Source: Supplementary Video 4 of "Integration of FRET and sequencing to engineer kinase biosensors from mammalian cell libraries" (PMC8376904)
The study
The authors make large libraries of FRET biosensors for tyrosine kinases in mammalian cells, varying the substrate peptide, and use cell sorting and sequencing to choose candidates. In the screening design, an active kinase domain is fused to the sensor, so the sensor phosphorylates itself.

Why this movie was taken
To test chosen ZAP70 sensors in living HEK 293T cells, before and after TAK-659, a moderate ZAP70 inhibitor (25 µM). Three panels, left to right: substrate variants SREYACI and SREYYDM, and the parental sensor (WT, substrate SREYVNV). Colour shows the ECFP/FRET emission ratio, from blue (0.25, low) to red (0.35, high); by design, a higher ratio means more sensor phosphorylation. In this display, brightness follows fluorescence intensity. Widefield time-lapse; the printed clock runs from 0.0 to 34.5 min. The time of drug addition is not marked in the frames seen. Scale bars 10 µm.

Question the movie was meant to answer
Does the emission ratio of each sensor change over time around inhibitor treatment, and how do the three sensors compare?

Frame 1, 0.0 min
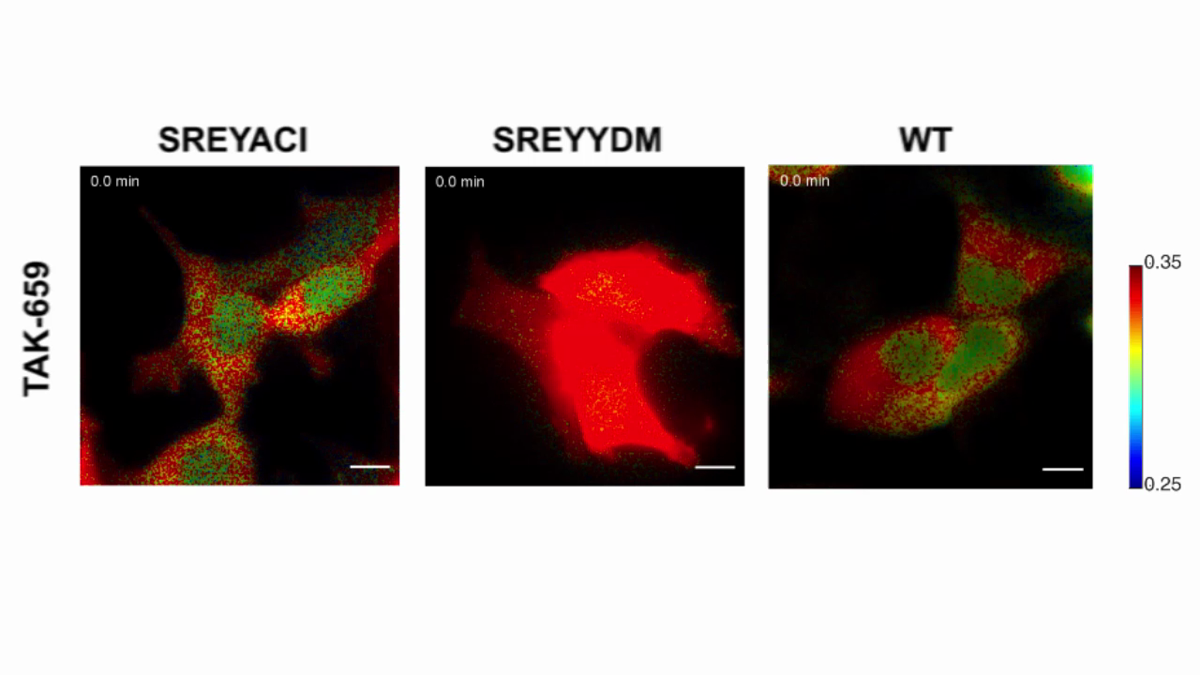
These HEK 293T cells carry a ZAP70 sensor whose phosphorylation reflects a contest between kinase and phosphatases. In sensors of this type, a phosphotyrosine-binding SH2 domain clasps the substrate peptide once it is phosphorylated, changing the distance or orientation of the fluorophores, so FRET falls and the ECFP/FRET ratio rises. HEK cells are not T cells and should have little ZAP70 of their own, so the activity probably comes from a kinase domain fused to the sensor, as in the screening design. TAK-659 should tip the balance: with ZAP70 blocked, the cells' phosphatases can strip the tyrosine and the ratio should drop.

At the start, the SREYYDM cells sit near the top of the displayed ratio almost throughout, consistent with heavy basal phosphorylation, though changes above the scale's limit would be hidden. SREYACI and WT cells are more graded: their cytoplasm is mostly high, while the oval nuclei read intermediate. Nuclear sensor may be less phosphorylated, perhaps because phosphatase activity differs there, but background differences could contribute. WT cells also differ from one another, and one at the field's edge reads much lower, probably reflecting variation in kinase-phosphatase balance or expression. No drug response can be judged yet.

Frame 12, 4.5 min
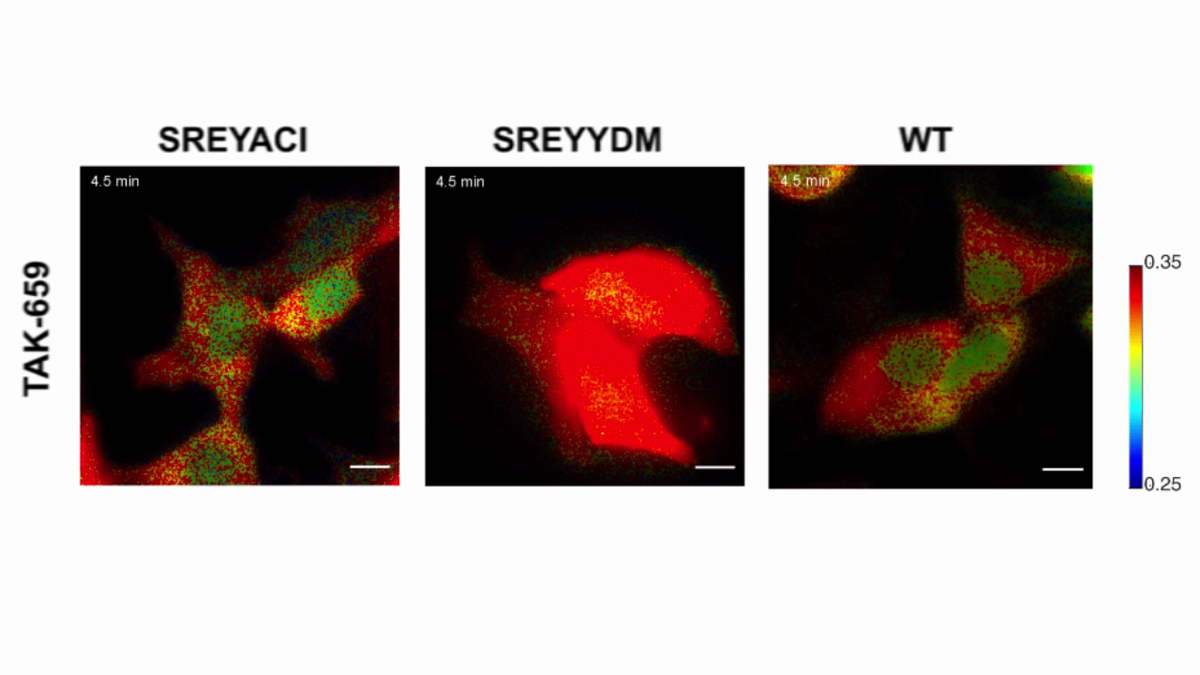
ZAP70 sensor sits near a steady balance in all three cell sets, with kinase and phosphatases roughly matched and no clear inhibitor response yet. SREYYDM cytoplasm stays flat at the top of the display to 4.5 min, so a modest change there would be hidden. Only the central, probably nuclear, patches of the two bright SREYYDM cells show anything: they gain lower-ratio pixels to 3.0 min, then recover slightly by 4.5 min. The nuclear pool lies lower in the other sensors too, so it is probably the first to come inside the displayed range, where small drift becomes visible.

WT cells hold or rise very slightly in both cytoplasm and nuclei. SREYACI cells keep high cytoplasm and intermediate nuclei, with at most a slight slip in the left cell. With the three sensors not moving together, a shared drug effect is unlikely so far, and these minutes probably serve as the untreated baseline. In the study's companion ZAP70 movie, TAK-659 is labelled only from 6.0 min, which fits that reading but does not fix the addition time here. Acceptor bleaching is a poor explanation for the patches, because it should raise this ratio.

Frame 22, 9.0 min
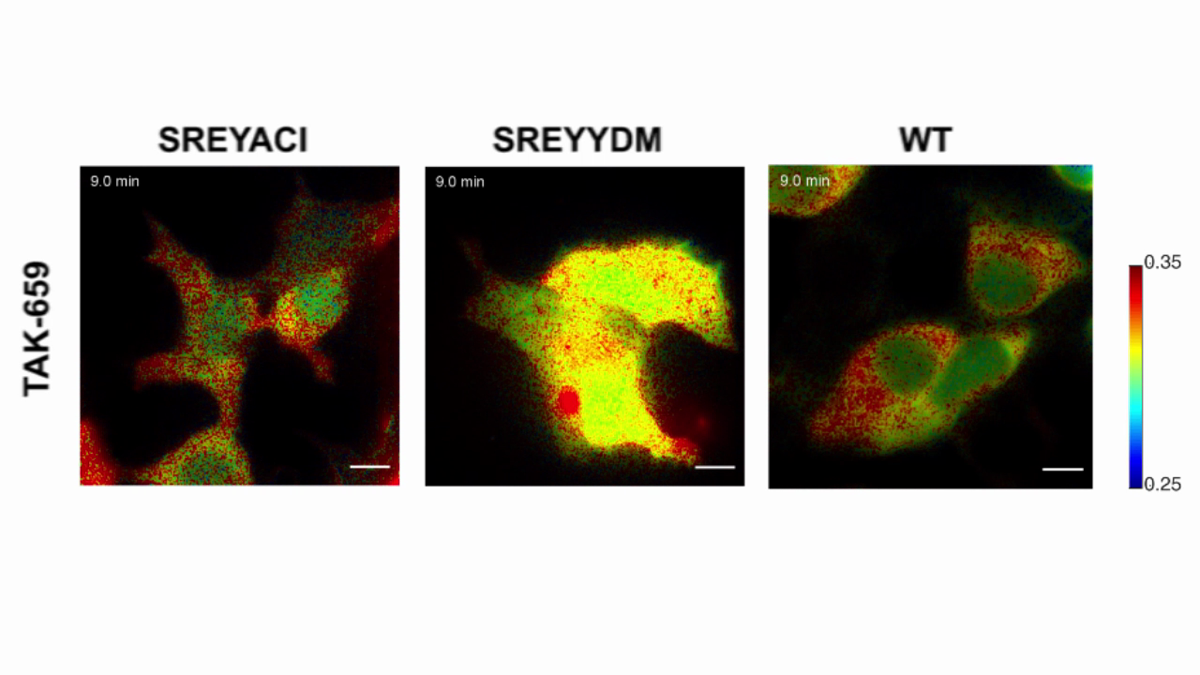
Phosphatases now appear to be outpacing ZAP70, as expected if TAK-659 reached the cells around 6.0 min. WT cells respond first: their cytoplasm becomes mixed from 6.0 min, and both cytoplasm and nuclei read lower by 9.0 min. SREYYDM cells slip slowly to 7.5 min, mainly over the central, probably nuclear, patches, then the two bright cells and their dim neighbour fall together to the upper-middle of the scale by 9.0 min. Their clipped start may hide an earlier fall. SREYACI changes least.

So large a SREYYDM step within 1.5 min fits a blocked kinase, phosphatases stripping the substrate and FRET recovering, although an optical contribution cannot be excluded. Cells in all three fields also reshape more between 6.0 and 9.0 min than before, another hint that drug was added then. Shape change alone need not lower the ratio: in the study's companion movie, cells with a kinase-dead ZAP70 sensor also reshape in TAK-659, yet their ratio does not fall. A round spot beside the lower SREYYDM cell's central patch and that cell's tip stay high; the spot may be a bleb, cell debris or a compartment where sensor is protected or its acceptor quenched.

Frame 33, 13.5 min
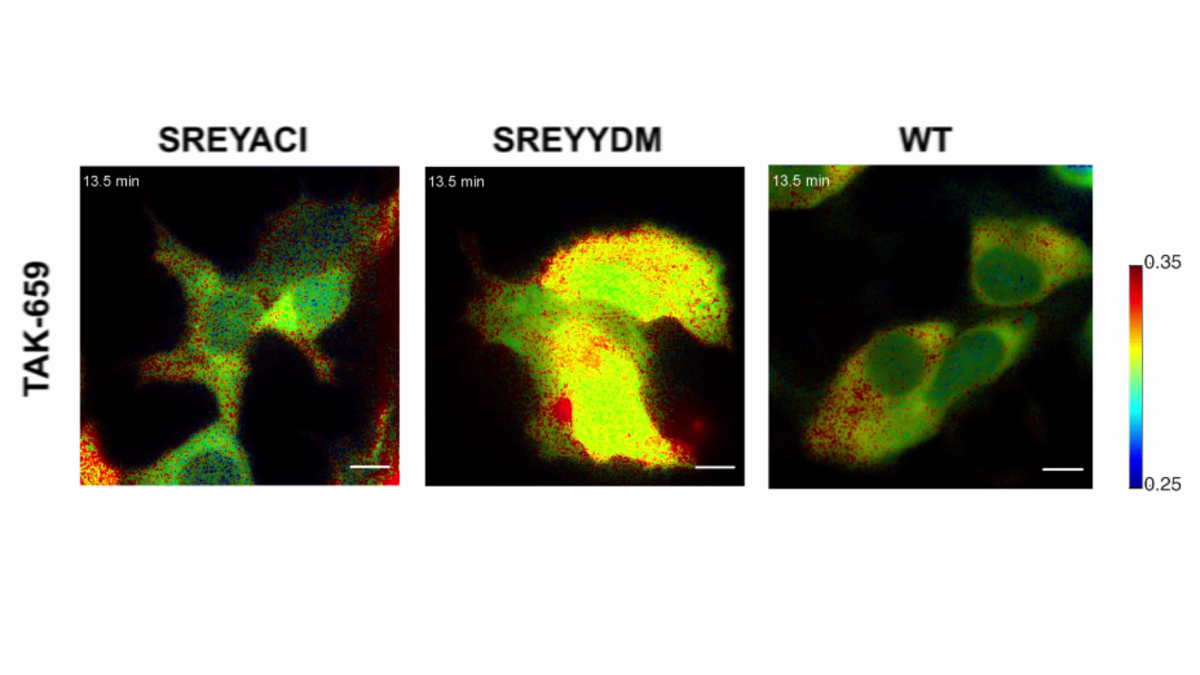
ZAP70 sensor is now losing phosphorylation in all three cell sets, as expected if TAK-659 has blocked the kinase and phosphatases are stripping the substrate. The SREYACI cells, which had changed least, now fall clearly: cytoplasm that was high at 9.0 min drops to intermediate by 13.5 min, most visibly at 12.0 min, and nuclei go lower still. Nucleus and cytoplasm falling together suggests that both pools turn over. WT cells also keep falling, and having started earlier, their upper cell's cytoplasm has by now dropped about as far as SREYACI cytoplasm, roughly 0.02 ratio units. The lower-left WT cell has left the display limit but still holds the highest WT cytoplasm. WT thus responds no less than SREYACI at this stage.

SREYYDM cells fall further at 10.5 min and stay low at 12.0 min, then partly rebound by 13.5 min, mainly in the cytoplasm and in the dim neighbour as well. Kinase recovery is possible, but the other sensors keep falling. A cause shared across this field, such as focus, background or illumination, is at least as likely, and the lower cell's edge and its high-ratio spot change shape at the same step. The next frames should show whether the rebound lasts.

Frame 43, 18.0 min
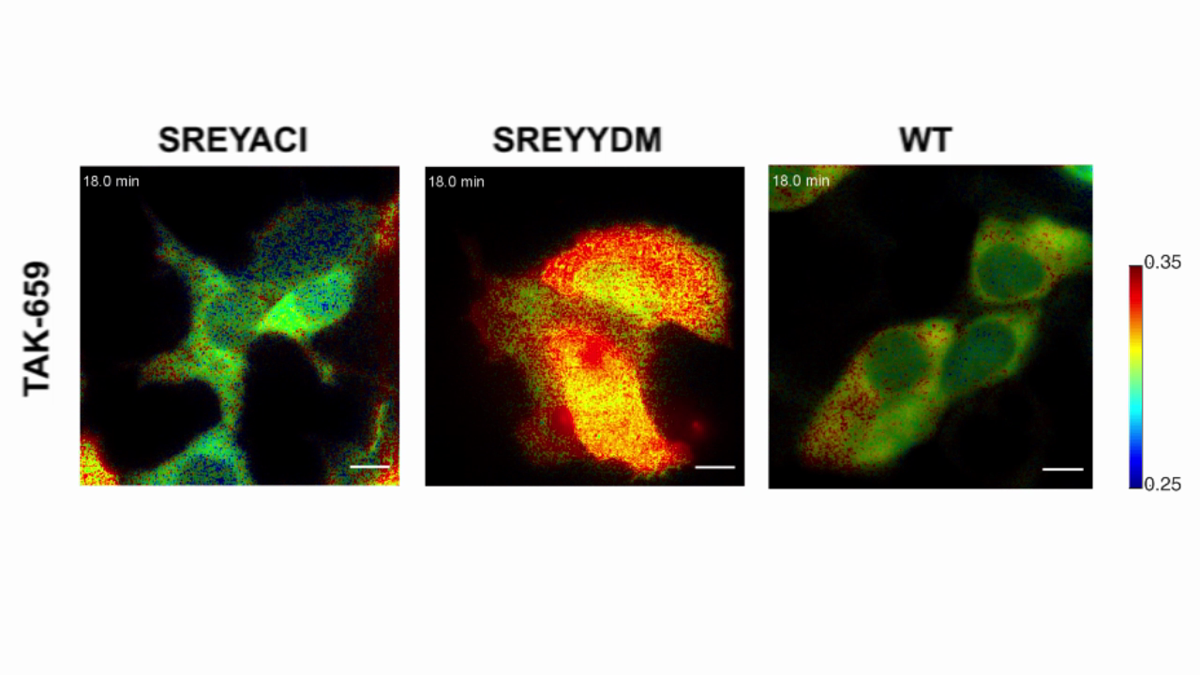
ZAP70 sensor keeps losing phosphorylation in the SREYACI cells, so phosphatases still appear to outpace the inhibited kinase. Their remaining high-ratio cytoplasm thins out step by step to 18.0 min, and the nuclei and the dim upper cell drift lower still. WT cells now nearly level off after their earlier fall: nuclei stay below cytoplasm, and scattered high-ratio pixels persist in the lower-left cell.

The SREYYDM rebound grows. The ratio jumps back up by 15.0 min, then holds to 18.0 min with high cytoplasm and lower, probably nuclear, patches. The two bright cells and their dim neighbour rise together, while cells with the other sensors do not, so the cause is probably shared by this field. Uneven drug mixing that lets kinase re-phosphorylate the sensor is possible, as is an optical change in background, illumination or focus; the cell edges give no clear sign of lost focus. That weakens a purely biochemical reading of the abrupt 9.0 min drop. The central patches still read below the start, so a real decline may lie underneath. In the lower cell, a diffuse high-ratio area that was absent at 12.0 min appears by 15.0 min and spreads. SREYACI is the set that is clearly still responding.

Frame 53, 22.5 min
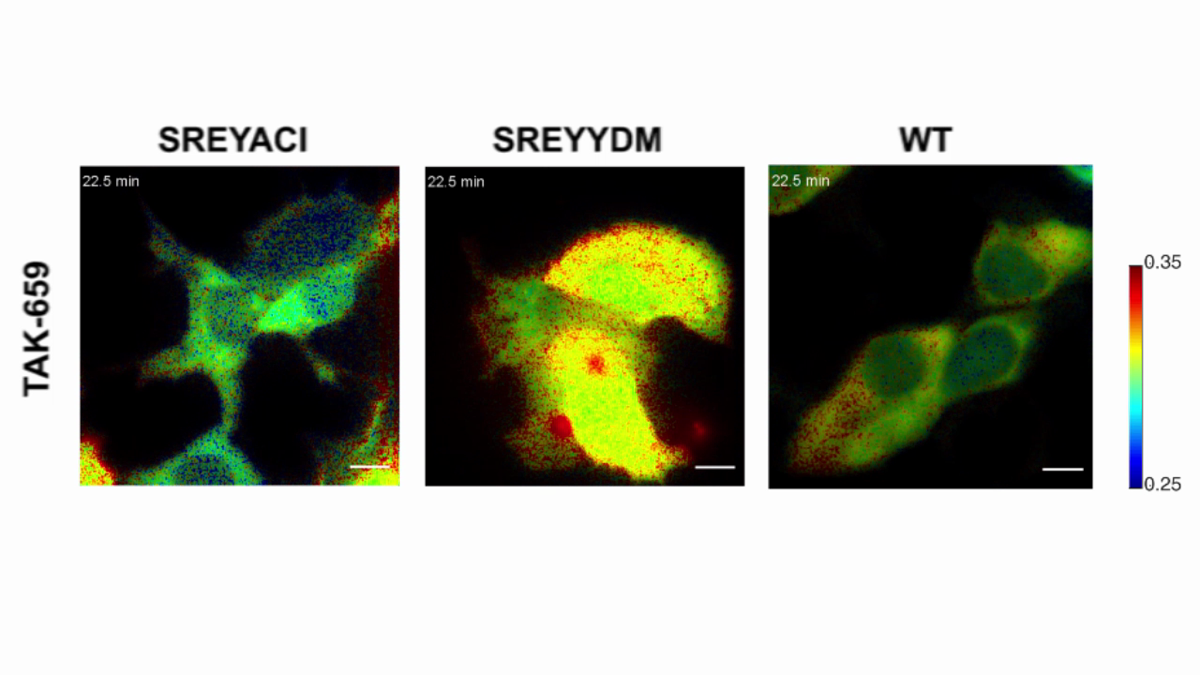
ZAP70 sensor in the SREYYDM cells is losing phosphorylation again, as expected if phosphatases are outpacing the inhibited kinase, so the rebound did not last. The ratio steps down at 19.5 and 21.0 min and slightly more at 22.5 min, taking the cytoplasm from near the top of the scale to upper-middle, while the central, probably nuclear, patches stay lowest and the upper cell's rim lags. The dim neighbour falls in step. Cell outlines barely change, so movement explains this fall poorly, but whatever raised the whole field at 15.0 min may simply be reversing.

In the lower SREYYDM cell, the diffuse high-ratio area shrinks to a small central spot, and the one at the cell's side stays high. Sensor there may be cut off from the phosphatases acting elsewhere, or its acceptor may be quenched, for instance in an acidic compartment; debris lying on the cell could look the same.

SREYACI cells still drift lower but more slowly, most visibly in the dim upper cell and the bright cell. WT cells barely change, and scattered high-ratio pixels persist in the lower-left cell, so WT seems to have reached its new balance.

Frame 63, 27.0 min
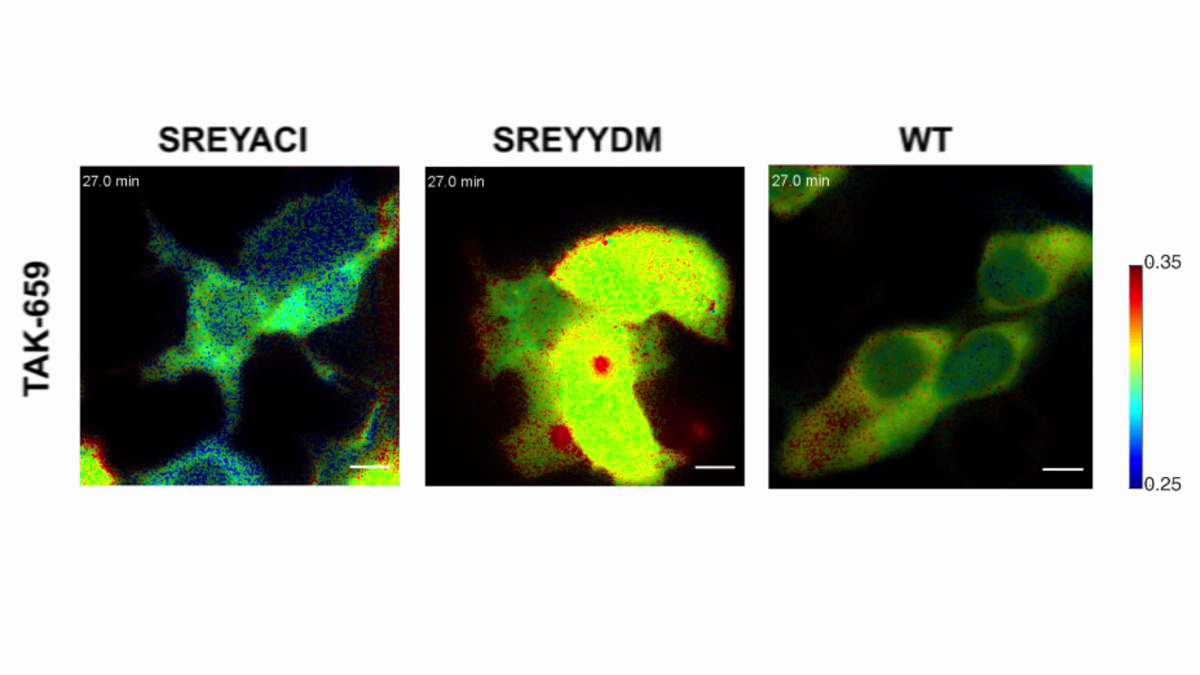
ZAP70 sensor in the SREYYDM cells loses more phosphorylation, as expected if phosphatases still outpace the blocked kinase. The ratio barely moves to 24.0 min, steps down across both bright cells by 25.5 min, and stays low at 27.0 min, with cytoplasm now close to the nuclear patches. Both pools therefore seem to be drained. The edges sharpen somewhat as the ratio falls, so a focus change may exaggerate the step. The central spot in the lower cell has become compact and stands out more strongly while its surroundings fall, so sensor there still seems shielded from phosphatases or has a quenched acceptor.

SREYACI cells keep slipping through 27.0 min, clearest in the dim upper cell and the bottom cell, so their sensor has not yet settled into a new balance. WT cells hold nearly level. Their lower-left cell still has the highest cytoplasmic ratio of that set, although well below its start, perhaps because its kinase activity remains relatively strong. SREYACI gives the steadiest response. Acceptor bleaching would push its ratio up rather than down, but background errors in the dimmer cells could add to the drift.

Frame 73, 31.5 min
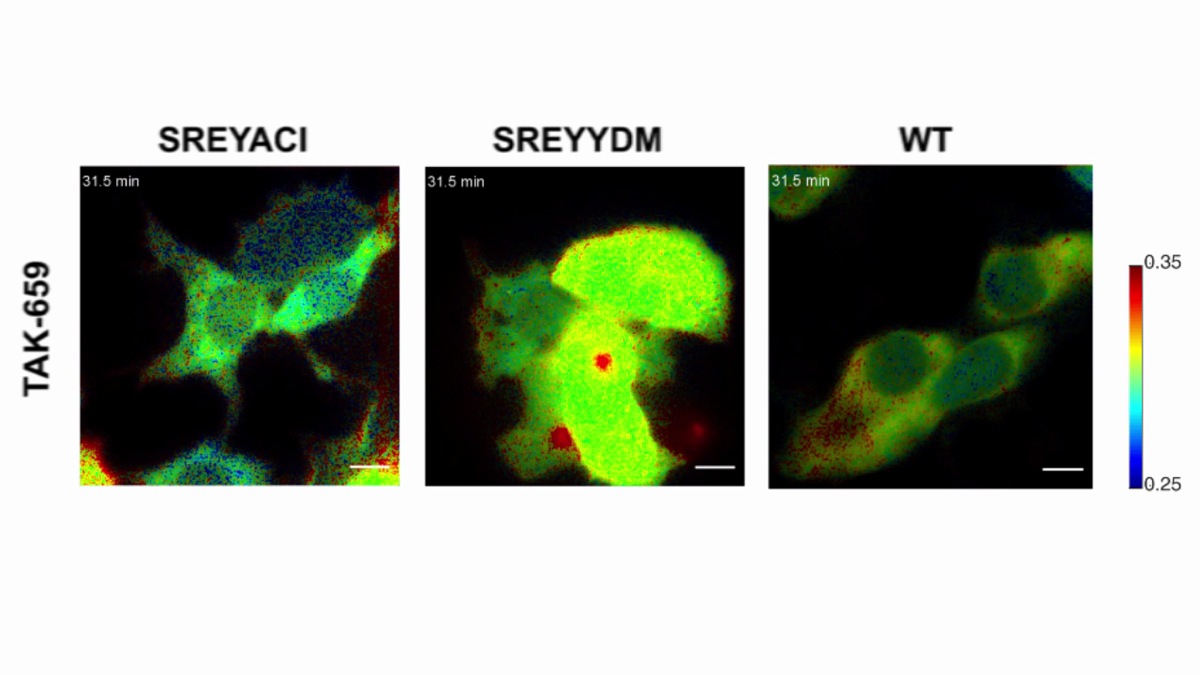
ZAP70 sensor in the SREYACI cells stops losing phosphorylation and partly reverses. From 28.5 to 31.5 min the ratio rises slightly in nuclei, in the left cell and in the dim upper cell, while the left cell's contact with the bright cell thins. Kinase and phosphatase may be reaching a new balance there. A small rise shared by several cells could also reflect background or illumination, and noise weighs most in the dim cell.

SREYYDM cells still lose a little phosphorylation, so phosphatases probably keep outpacing the blocked kinase. The ratio eases down to 30.0 min, then drops slightly more by 31.5 min, leaving both bright cells near the middle of the scale, with cytoplasm and nuclear areas now similar. The dim neighbour falls with them. The upper cell's margin shifts as it falls, so movement or focus may contribute. The compact spot in the lower cell and the one at its side stay high, consistent with shielded sensor or a quenched acceptor.

WT nuclei slip only slightly, and the lower-left cell's cytoplasm stays highest in that set while growing dimmer. SREYYDM is the only set that clearly declines over these minutes.

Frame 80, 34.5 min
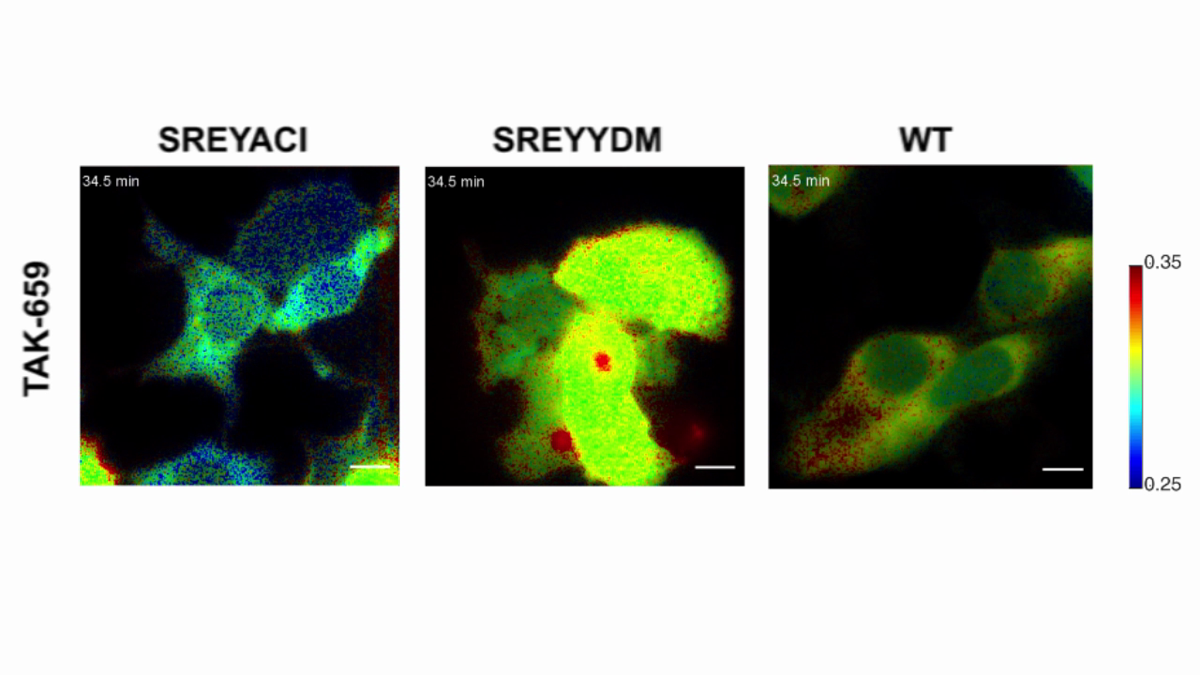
ZAP70 sensor in the SREYACI cells resumes losing phosphorylation, so phosphatases probably still outpace the blocked kinase. The ratio falls at 33.0 min and again by 34.5 min, as low-ratio pixels spread through the dim upper cell, the bottom cell and the bright cell's central, probably nuclear, region. The left cell follows, so the reversal by 31.5 min was probably only a pause or noise.

SREYYDM cells hold near mid-scale, and their high-ratio spots persist. WT nuclei read slightly higher, and the lower-left cell's cytoplasm regains some high-ratio pixels as it dims, which may be partial re-phosphorylation or only background.

Over the movie, SREYACI shows the clearest sustained decline: about 0.035 in cytoplasm and 0.02 in nuclei. SREYYDM falls by at least about 0.03, but clipping and field-wide jumps obscure its size and timing. WT cytoplasm in the upper cell falls by about 0.02, nearly all of it by 16.5 min, when SREYACI had fallen no further. SREYACI's advantage therefore comes from continuing to fall after WT levelled off. This fits a larger final response from the chosen substrates, although few cells and unmarked drug addition limit the comparison.

